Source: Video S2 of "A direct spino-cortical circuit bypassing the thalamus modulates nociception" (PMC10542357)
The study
The authors use viral tracing, calcium imaging and behavioural tests in mice to study how signals from painful stimuli reach the sensorimotor cortex, and compare layer 4 neurons with a group of layer 5 neurons.

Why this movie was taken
The video legend says it shows layer 4 neurons; a separate video covers layer 5. A Scnn1a-Cre mouse received a Cre-dependent virus so that layer 4 neurons make the calcium sensor GCaMP6s (grey, brighter when calcium rises). The mouse is awake and head-fixed under a two-photon microscope, viewed through a cranial window over hindlimb somatosensory and motor cortex. In these experiments the hindpaw sole is stimulated electrically (30 V, 50 Hz, 200 ms); the stimulus times in this file are not given. Single panel; printed clock from 0 to about 65.9 s. Imaging was at 33.3 ms per frame, but many frames of the file are repeats. No scale bar.

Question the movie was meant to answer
Does calcium in layer 4 neurons change during recordings with hindpaw stimulation, and if so, in which cells and when?

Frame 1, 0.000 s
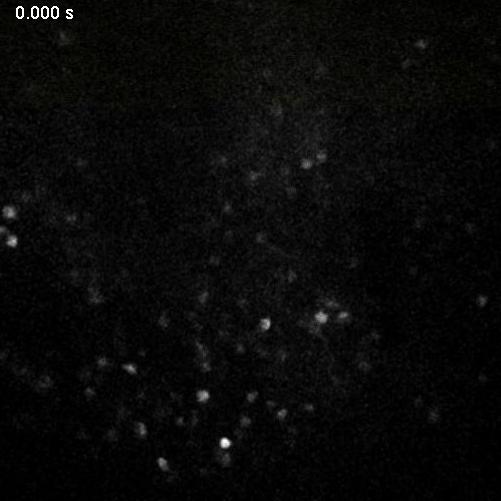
The cells filmed here are layer 4 neurons in the hindlimb sensorimotor cortex of an awake mouse, the layer that in sensory cortex classically receives much of the thalamic input. Signals from the hindpaw normally climb through the spinal cord and brainstem to the thalamus, whose axons excite layer 4 cells; these in turn drive one another and the layers above. When a neuron fires, voltage-gated channels let calcium in, and GCaMP6s binds it and brightens. This sensor reports bursts well but decays over roughly a second, so it blurs individual spikes. The experiment asks whether brief, strong shocks to the paw recruit these cells, and whether they respond together or singly.

At the start the population looks mostly quiet: several dozen compact cell bodies are detectable, most barely above background, and the surrounding neuropil is dim, with no sign of widespread synchronous activation. A handful are brighter, one strikingly so. These may be firing spontaneously, as awake cortex does, but a single frame cannot separate high calcium from high sensor expression; a cell that stays bright throughout would favour expression or poor health. The visible cells are unevenly spread, probably reflecting viral infection, focal depth or the sparser layer 4 of motor cortex, as well as activity.

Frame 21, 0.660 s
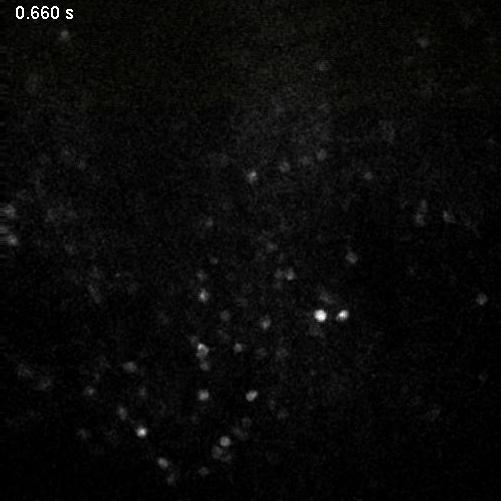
Layer 4 changes abruptly as the first hindpaw shock arrives, but most of the change is probably tissue moving through the focal plane rather than calcium. A banner over the field at about 0.40 and 0.53 s is gone by 0.66 s; it is probably the stimulus marker, since its duration fits a 200 ms shock. Activity changes little before it. By 0.53 s a neighbouring pair of neurons brightens, along with several scattered cells, and most hold or build by 0.66 s. That timing could suit thalamic drive read through GCaMP6s. The neuropil stays dim, so any recruitment is sparse.

Other cells fade over the same interval, including one of a pair farther up the field and the initially brightest neuron, which loses over half its signal in about a quarter of a second. That is fast for GCaMP6s to unload calcium. The cells move sideways by only about a tenth of their width, so a flinch probably shifted the brain in depth, swapping cells in and out of focus; such axial shifts of several micrometres are known in awake mice (PMC7318612). Brightening that outlasts the fading of the others would favour true calcium entry.

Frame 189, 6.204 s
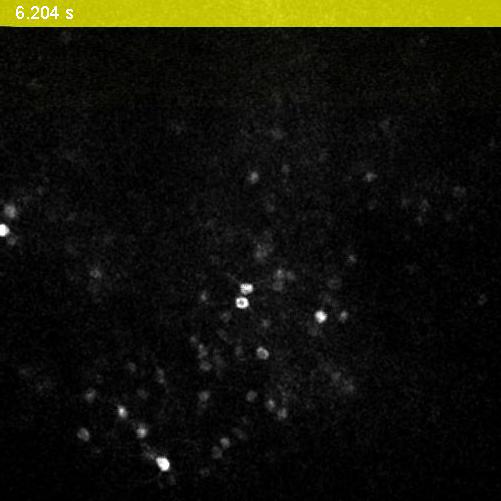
The layer 4 neurons take turns rather than firing as one. The neighbouring pair that lit up after the first marker is still bright at about 1.6 s, then fades by 2.5 s. The neurons that dimmed at the marker stay dim for much the same period and recover as the pair fades, so the focal plane probably stays displaced and unsteady until about 3 s. The pair's persistence therefore does not by itself show calcium entry.

Other cells brighten later. A ring-shaped neuron, its nucleus dark because GCaMP6s stays in the cytoplasm, appears by 2.5 s and strengthens. Another neuron lower in the field flares by 4.4 s, its processes briefly visible, and stays bright; the picture is steadier by then, so this rise is more convincing. Seconds after the shock, it is too late for direct thalamic relay and is probably spontaneous, recurrent or movement-related firing.

The marker is now back, about 5.7 s after the first. A neuron at the field's left edge was already brightening by 5.5 s, so it is not answering this shock. The ring-shaped cell's close neighbour jumps with the marker, but lower neurons dim in the same frames, so it may simply have come into focus.

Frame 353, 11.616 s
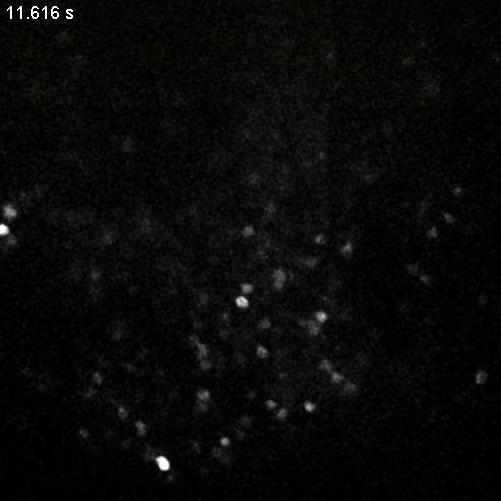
The second shock is not followed by a shared volley in layer 4, but a few neurons keep gains that movement does not readily explain. By about 6.5 s the right-hand pair and the ring-shaped cell's neighbour fall back and the dimmed lower neurons recover together, as a focal plane returning after roughly 0.4 s would produce. In contrast, a small neuron to the right of the ring-shaped cell, almost invisible before the shock, is clear by 6.3 s and then declines slowly to about half by 11 s. An isolated neuron far to the right gains at 6.5 s and holds, and a neuron above the ring-shaped cell, with faint processes, rises from about 6.9 to 7.2 s, after focus has returned. These lags could reflect ascending input spreading through cortex, or activity linked to a flinch; one trial cannot separate them.

The picture then holds nearly steady. A neuron in the lower part of the field brightens from about 9 to 11.6 s, and a few others toward the right emerge by 10.7 s. Several seconds after the shock, this scattered firing is probably spontaneous or behaviour-related. The left-edge and lowermost neurons stay bright throughout, outlasting one GCaMP6s transient: sustained firing or raised resting calcium would explain it.

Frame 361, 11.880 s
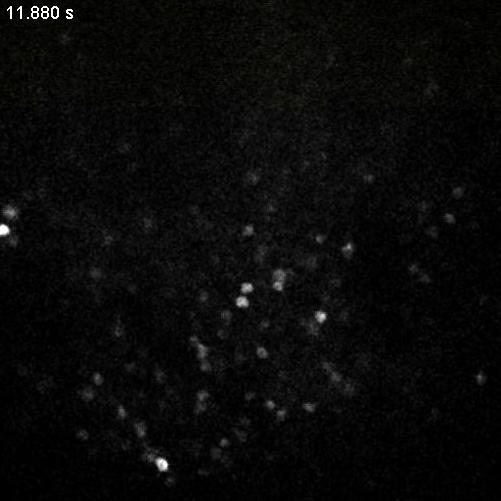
The third shock may recruit a few layer 4 neurons, and again there is no population-wide volley. The marker returns at 11.75 s and is gone by 11.88 s. Its roughly 5.7 s spacing from the last supports the idea that it flags a regular stimulus. During the marker the cells barely brighten. By 11.88 s, the upper of two close neighbours in mid-field has brightened to nearly match its partner, and a small cell beside them stands out. Such a delay fits ascending input followed by GCaMP6s's slow rise, so any response may still be building.

Several lower neurons dim from the marker onward, faster than GCaMP6s usually releases calcium, and a ring-shaped cell near the right edge narrows. A focal shift, perhaps from a flinch, could therefore explain some gains too. The mid-field cells hold their positions, but a shift in depth would leave positions unchanged, so that does not favour calcium. The small cell is the better candidate because it also kept a gain after the previous shock; continued brightening would support calcium entry. The surrounding neuropil stays dim.

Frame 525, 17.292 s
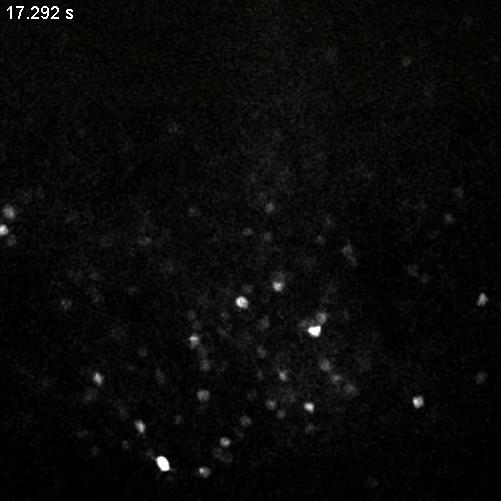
Layer 4 activity after the third shock builds cell by cell over seconds rather than as a shared volley. By about 12.3 s the upper mid-field neighbour has fallen back and the dimmed lower neurons are recovering, as the focal plane returns. The small cell beside it keeps about half its gain and climbs again from 13 s, so it remains a candidate responder. The lower neighbour then brightens sharply between 12.4 and 12.8 s, with a thin process visible, and a neuron farther left in mid-field rises over the same second. Both start after the movement has ended, which favours calcium entry. A delay near 0.7 s is long for direct relay but could reflect recurrent or flinch-related firing. The lower neighbour stays bright for over four seconds, so it probably keeps firing, since one brief GCaMP6s transient would have decayed.

Later rises come while the tissue is steady: a lower neuron flares by 13.7 s, as does one just below the brighter cell of the right-hand pair; two near the right edge follow by 14.5 s, and a small one lower in the field by about 15 s. Such staggered delays are too long for direct thalamic relay, suggesting recurrent, behaviour-related or spontaneous firing.

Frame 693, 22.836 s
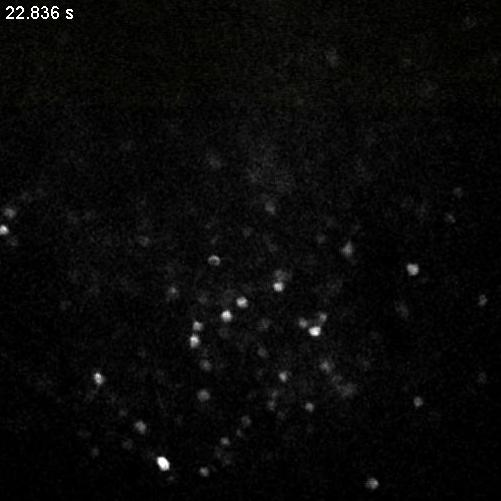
Layer 4 first shows the fourth shock as a brief mixed change, then recruits individual neurons in sequence. The marker appears at 17.42 s. By 17.56 s neurons in mid-field, left of centre and at the lower left brighten while two on the right lose most of their signal; nearly all of this reverses by about 18.1 s, too fast for GCaMP6s and best explained by a focal plane that moved and returned.

Two cells outlast that movement. The mid-field chain's upper neuron stays bright to about 18.5 s, fading after the others have already dropped, and the isolated neuron farther right gains by 18.1 s, then climbs to a peak near 20 s. Both are plausible responders, but one trial cannot establish that.

Others join in steadier tissue, where calcium entry is the best explanation: two stacked neighbours left of centre strengthen by 19.1 s, a cell between them and mid-field builds through 20 s, and a ring-shaped neuron is clear by 21 s, its nucleus still dark. These lags favour recurrent, behaviour-related or spontaneous firing over direct thalamic relay. Meanwhile, several neurons toward the right fade over several seconds, slower than one brief GCaMP6s transient, so the active set turns over without a shared volley.

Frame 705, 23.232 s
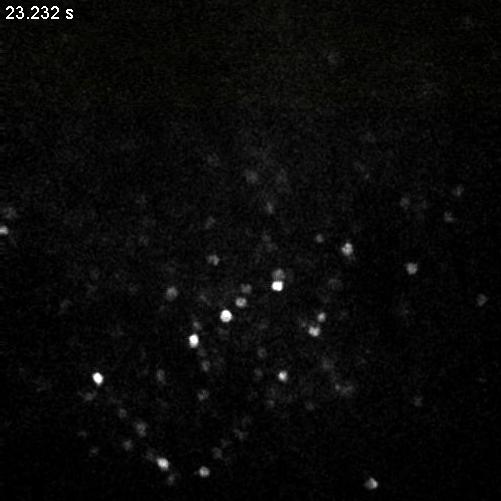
The next shock may drive calcium up in a few layer 4 neurons, but the same instant shifts the tissue, so the two are mixed. The marker returns near 22.97 s, fitting the roughly 5.6 s rhythm. Cells barely change at its onset; by 23.10 s several brighten, and by 23.23 s the lower of the two stacked neighbours, two neurons along the mid-field chain and one at the lower left are clearly brighter. That delay suits ascending input and GCaMP6s's slow rise.

Meanwhile the lowermost neuron, the upper stacked neighbour and the brightest of the trio to the right dim, too fast for normal calcium clearance. The ring-shaped neuron loses its clear rim, and a wedge-shaped cell rounds up as it brightens. A flinch moving the focal plane would explain these opposite changes, as after earlier markers. Brightening that persists or grows would strengthen the case for the candidates; the dim neuropil still argues against a large shared volley.

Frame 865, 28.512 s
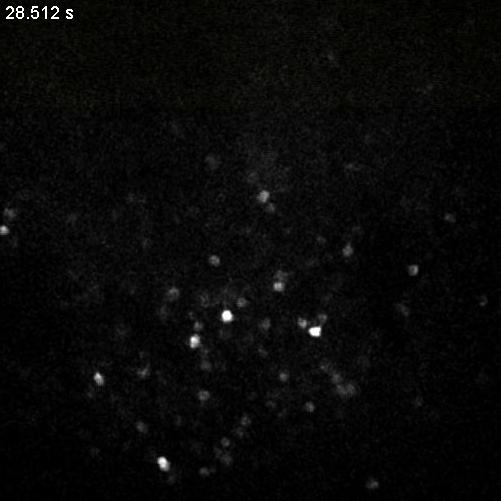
After the shock, one layer 4 candidate gives a transient-like response while others stay active, again without a shared volley. The upper candidate in the mid-field chain drops sharply by 24.2 s, then fades slowly to 28.5 s. The slow part fits calcium clearance, but the early drop coincides with changes in several outlines, so focal plane probably contributes. The lower chain neuron and the lower stacked neighbour stay bright for five seconds, too long for one brief GCaMP6s transient, suggesting repeated firing or raised baseline calcium.

The brightest of the right-hand trio, dim at 23.2 s, is back by 24.2 s and then steady. This rebound supports the earlier reading that a flinch briefly moved it out of focus.

Once the tissue settles, a neuron above the chain emerges by about 26 s and strengthens, and the trio's left member brightens by 27.6 s. Both rise seconds after the shock and before the next one expected near 28.6 s, so spontaneous, recurrent or behaviour-related firing is likelier than direct thalamic relay.

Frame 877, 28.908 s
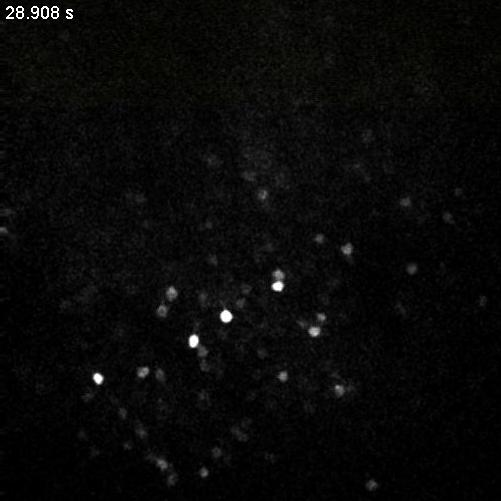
The sixth shock again brings up a small set of layer 4 neurons, and the repetition matters. The marker returns by 28.64 s, as predicted, and is gone by 28.91 s. The lower stacked neighbour, the upper candidate in the mid-field chain and the lower-left neuron brighten, as they did after the previous shock. The chain cell and its neighbour just above begin rising by 28.78 s, and a few faint neurons farther toward the upper right emerge by 28.91 s. This suits ascending input read out through slow GCaMP6s.

However, the same cells also fade again: the brightest of the right-hand trio and the lowermost neuron stay bright through the marker, then drop within about 0.13 s, too fast for calcium clearance. A stereotyped flinch could shift focus the same way each time, so repetition alone does not prove a response. The chain cell's earlier start modestly favours real calcium entry. The neuropil remains dim.

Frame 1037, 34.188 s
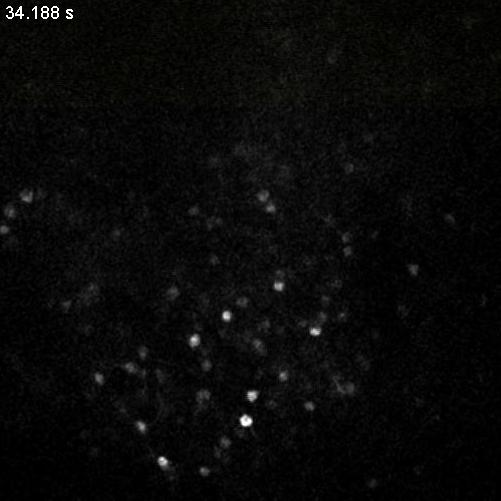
The candidate responders give up much of their gain within a second of the shock. The lower stacked neighbour, the mid-field chain cells and the lower-left neuron all drop by 29.8 s, then hold at a lower, nearly constant level. GCaMP6s decay could contribute, but the brightest of the right-hand trio and the lowermost neuron rebound in the same interval, so the focal plane has probably returned. The shock-locked brightening is therefore likely part calcium, part movement, while the steady remainder suggests ongoing firing or raised resting calcium.

With the tissue settled, a neuron in the lower part of the field emerges at 31.5 s and flares by 32.5 s, faint processes near it and its nucleus still dark, as cytoplasmic GCaMP6s predicts. Its neighbour just above follows, strengthening to 33.3 s, and both stay bright, suggesting repeated firing. They may share input or be connected, but about three seconds after the shock, recurrent, behaviour-related or spontaneous activity is likelier than direct thalamic relay.

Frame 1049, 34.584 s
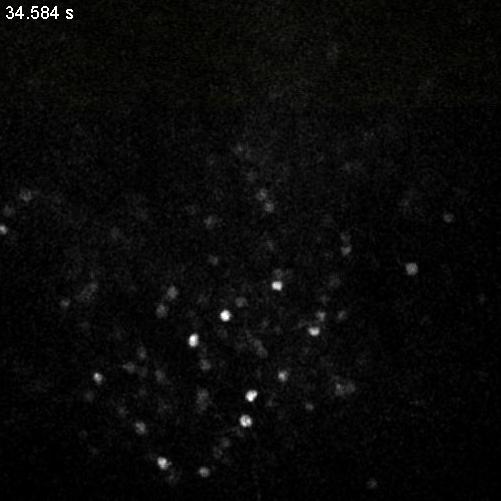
The seventh shock again coincides with brightening in a small, recurring set of layer 4 neurons, but the speed and direction of the changes point to movement mixed with any calcium response. The marker is back at 34.32 s, keeping the roughly 5.6 s rhythm, with little gain in these cells yet. By 34.45 s the mid-field chain cells and the lower-left neuron are brighter, then mostly hold to 34.58 s. That latency fits ascending input, but a quick step and plateau is less typical of GCaMP6s's gradual rise.

The two neighbours that became active together before this shock now diverge: the lower one drops within about 0.13 s, too fast for calcium clearance, while the upper brightens. An isolated neuron to the right also rounds up as it brightens. A repeatable flinch shifting focus explains these changes well. A faint cell emerging left of centre by 34.58 s is a possible late responder. The neuropil stays dim, giving no sign of a large shared volley.

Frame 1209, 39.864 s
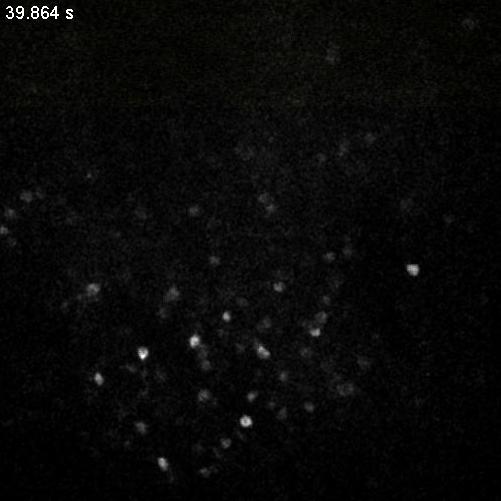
Layer 4 loses most of its shock-locked brightening within a second, then recruits new neurons one at a time. The upper two mid-field chain cells and the upper of the two lower neighbours fall by 35.5 s, while the lower neighbour rebounds. That reversal supports a flinch that moved the focal plane and then relaxed, although calcium clearance may contribute to the falls. The isolated neuron to the right is different: it roughly doubles at the shock and stays up for seconds after focus has returned, as it did after the fourth shock, so it is a better candidate for calcium entry. The neuron at the chain's lower-left end stays bright, suggesting continued firing or raised resting calcium.

With the tissue settled, later rises are more convincing. An elongated neuron below the chain builds from about 35.5 s and persists. Another, farther left, flares by 38.1 s with a faint process below it, and stays bright. The isolated neuron strengthens again by 38 to 39 s, as does a cell farther left. These delays of one to five seconds favour recurrent, spontaneous or behaviour-related firing over direct thalamic relay. The next marker, due near 39.9 s, has not appeared, so these cells cannot be responding to that shock.

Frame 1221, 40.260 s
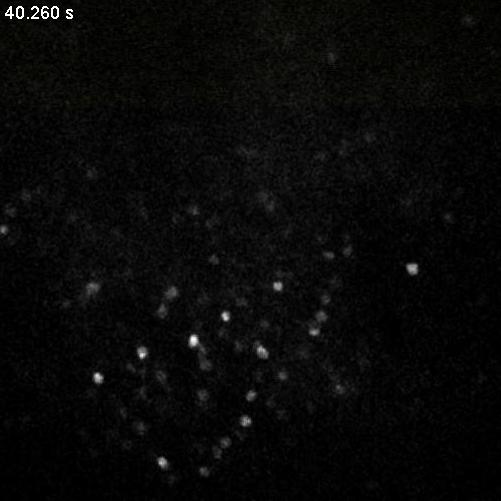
The eighth shock again brings up the same few layer 4 neurons, and a repeated shift of the tissue probably accounts for much of it, with a real calcium response possible. The marker is on at 40.00 s, keeping the 5.7 s rhythm. At marker onset the mid-field chain is nearly unchanged. By 40.13 s its three cells brighten and the lower-left neuron gains too, and all mostly hold at 40.26 s. A cell left of centre emerges below its neighbour, much as a possible late responder did there last time.

Ascending input would fit this short delay, and recurrence in the same cells suggests a reliable subset. But the gains have shrunk as these cells' own brightness has fallen over successive shocks, as expected if each cell simply moves in and out of focus. The lower of the two lower neighbours again loses its bright rim within about a quarter second while the upper one brightens, so a stereotyped flinch still explains part of it. The dim neuropil again gives no sign of a large shared volley.

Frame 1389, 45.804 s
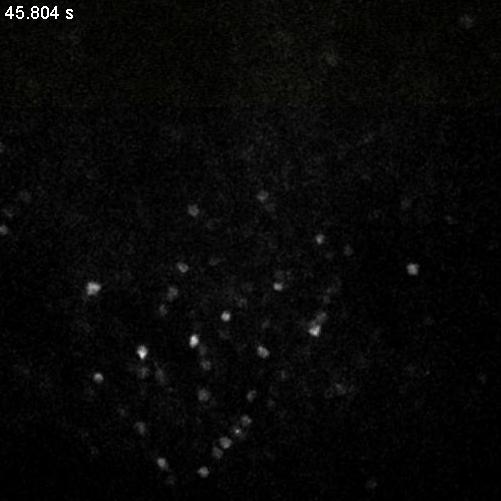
Layer 4 again gives up its shock-linked brightening and then activates single neurons seconds later. By 41.2 s the mid-field chain cells and the lower-left neuron have dropped to a lower level, while the lower of the two lower neighbours recovers its rim. These opposite changes fit a relaxing flinch, with some calcium clearance possible.

In the steadier tissue, a neuron to the right of the chain flares by 42.1 s and stays bright, suggesting repeated firing. The far-left neuron builds through about 44 s, and a cell above the chain's left side becomes distinct by 43 s. Delays of two to four seconds again favour recurrent, spontaneous or behaviour-related activity over direct thalamic relay.

The marker for the ninth shock appears at 45.67 s and is gone by 45.80 s. By then the upper-left chain cell brightens, new cells appear in the lowermost row, and the lower neighbour dims; the mixed directions again implicate movement, and the neuropil stays dim.

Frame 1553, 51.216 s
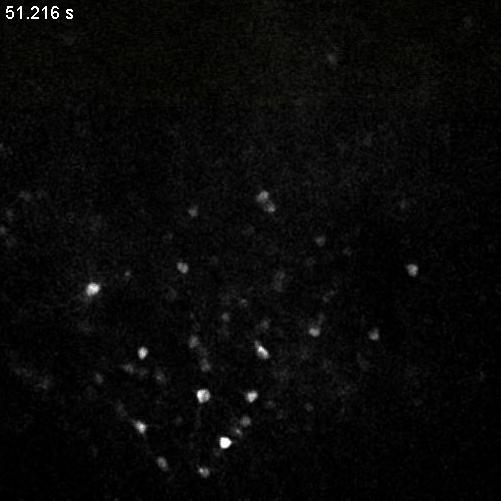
Layer 4 loses most of its brief brightening after the ninth shock, but a few neurons keep rising, and others follow in sequence. By 46.7 s the mid-field chain cells and the lower-left neuron have dropped, as after earlier shocks. The isolated neuron to the right instead doubles between 45.8 and 46.2 s and fades only over seconds, and a lower-field neuron holds what it gained at the shock. Outlasting the focal shift, both are candidate calcium responses, though direct relay and flinch-related firing cannot be told apart. From 48.3 to 48.6 s the chain's lower-left and middle cells brighten again while a neuron low on the left dims; both changes reverse by 49.4 s. No shock is expected then, so this echo of the shock-linked pattern suggests that tissue movement alone can produce much of it, though spontaneous firing remains possible.

Later rises last longer. That lower-field neuron climbs again from 48.6 s and becomes the brightest by 49.4 s, when an elongated neuron below the chain also flares. Another joins by 50.3 s, and its neighbour to the left strengthens through 51.2 s, with a faint process below it. These staggered, sustained rises fit recurrent, spontaneous or behaviour-related bursts; the next shock is due only near 51.4 s. The neuropil stays dim.

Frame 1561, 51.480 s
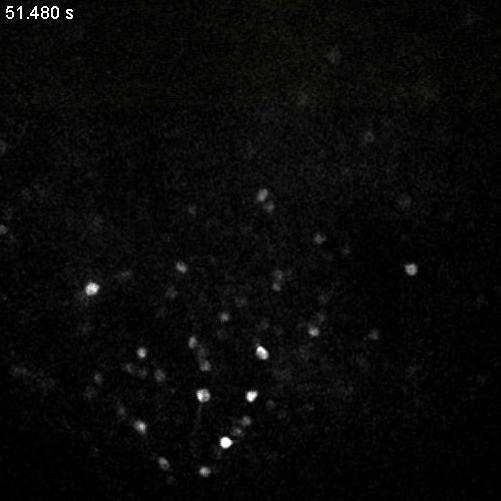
The tenth shock in this sequence produces no shared layer 4 volley; what changes is probably mostly the slice of tissue in focus. The marker is on at 51.35 s, keeping the 5.7 s rhythm, and is gone by 51.48 s. Already during it, a neuron on the left and a small one on the right dim, too fast for calcium clearance, while the elongated neuron below the chain fills out and the isolated neuron to the right rounds up. These opposite changes fit a flinch, or a muscle twitch evoked directly by the current.

The neuron below and left of the elongated one gains modestly across both steps, and a faint ring-shaped cell emerges toward the upper right by 51.48 s. Both could be responding to ascending input, but only persistence would separate calcium entry from refocusing. The brightest lower neuron hardly changes, so its earlier firing or raised calcium simply carries through the shock. The neuropil stays dim.

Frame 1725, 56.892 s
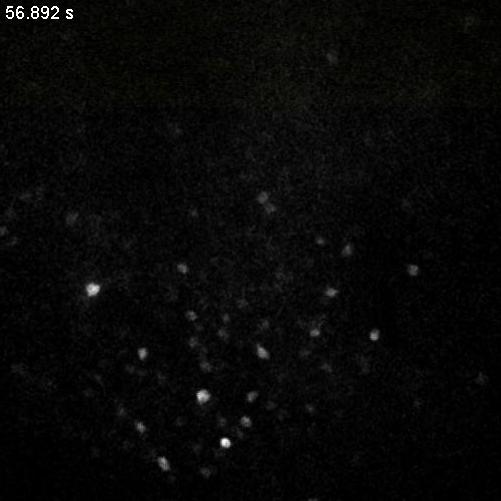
Layer 4 largely settles back after the tenth shock, but a few neurons rise past their earlier level rather than merely recovering. By 52.4 s the candidate below and left of the elongated neuron has dropped sharply, and the faint ring-shaped cell toward the upper right does not persist, so neither gains support as a sustained responder. A small neuron on the right, dimmed at the shock, climbs by 52.2 s to well above its level before the shock, and one low on the left nearly doubles over the same second. A focal plane returning after a flinch would only restore earlier brightness, so these two probably also take in calcium, in response to the shock, the movement, or neither.

Afterward the tissue is steadier. The elongated neuron fades over several seconds, as expected when firing wanes and calcium is pumped out, while the two brightest lower neurons stay bright, implying continued firing or raised resting calcium. A small cell above the mid-field chain appears by 55.0 s and another toward the upper right becomes clearer by about 56 s, probably through spontaneous, recurrent or behaviour-related firing. No shared volley appears. The next shock, due near 57 s, has not yet come.

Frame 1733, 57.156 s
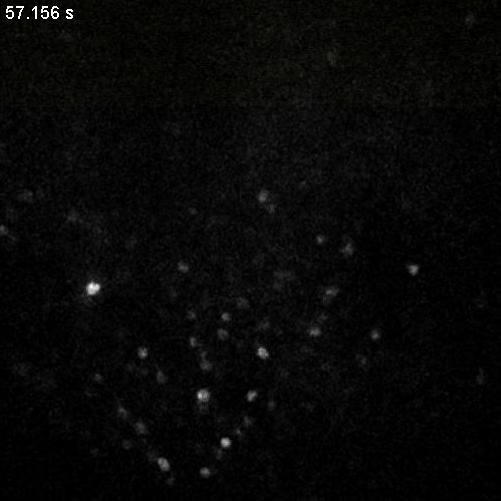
The eleventh shock again produces no shared layer 4 volley, and most changes probably come from the tissue moving as the paw is stimulated. The marker is on at 57.02 s, keeping the 5.7 s rhythm, and is gone by 57.16 s. Already during it, the small neuron on the right, one low on the left and the neighbour just above the lowest bright cell dim, too fast for GCaMP6s to release calcium. The small right-hand cell also dimmed at the previous shock and recovered within about a second, which supports a repeatable flinch or directly evoked muscle twitch.

A few neurons gain instead: the one in the lowermost row brightens during the marker and keeps its gain, while a small cell in mid-field becomes clearer by 57.16 s. The later rise better suits ascending input read through a slow sensor, but both could be refocusing. The brightest neuron on the left barely changes, so its firing or raised calcium probably continues. The neuropil stays dim.

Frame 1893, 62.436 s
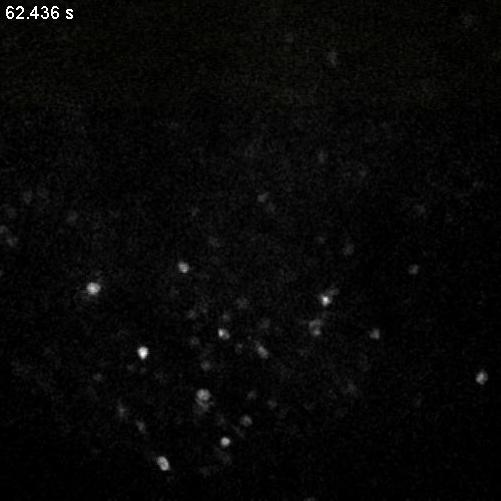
Layer 4 gives one of its more convincing calcium transients after the eleventh shock, then recruits other neurons one by one. A mid-field neuron, faint at 57.16 s, climbs steadily from about 57.5 s, is bright by 58.0 s, holds to about 59.7 s, and then declines over several seconds. This fits a burst, or several, read out through GCaMP6s. Its rise starts roughly half a second after the shock, as the brief focal shift ends, so refocusing is a poor explanation; whether the shock, a flinch or chance set it off is open. A neuron in the lowermost row loses brightness then, weakening its case as a responder.

With the tissue steadier, a left-hand neuron builds by 59.1 s, flares by 60.2 s and stays bright, and the lowest bright neuron, long dim, roughly doubles by 59.3 s. A cell near the right edge follows by 60.7 s, and another right of the chain strengthens through 61.5 s. These lags of two to four seconds again favour recurrent, spontaneous or behaviour-related firing. The next shock is due near 62.7 s, and the neuropil remains dim.

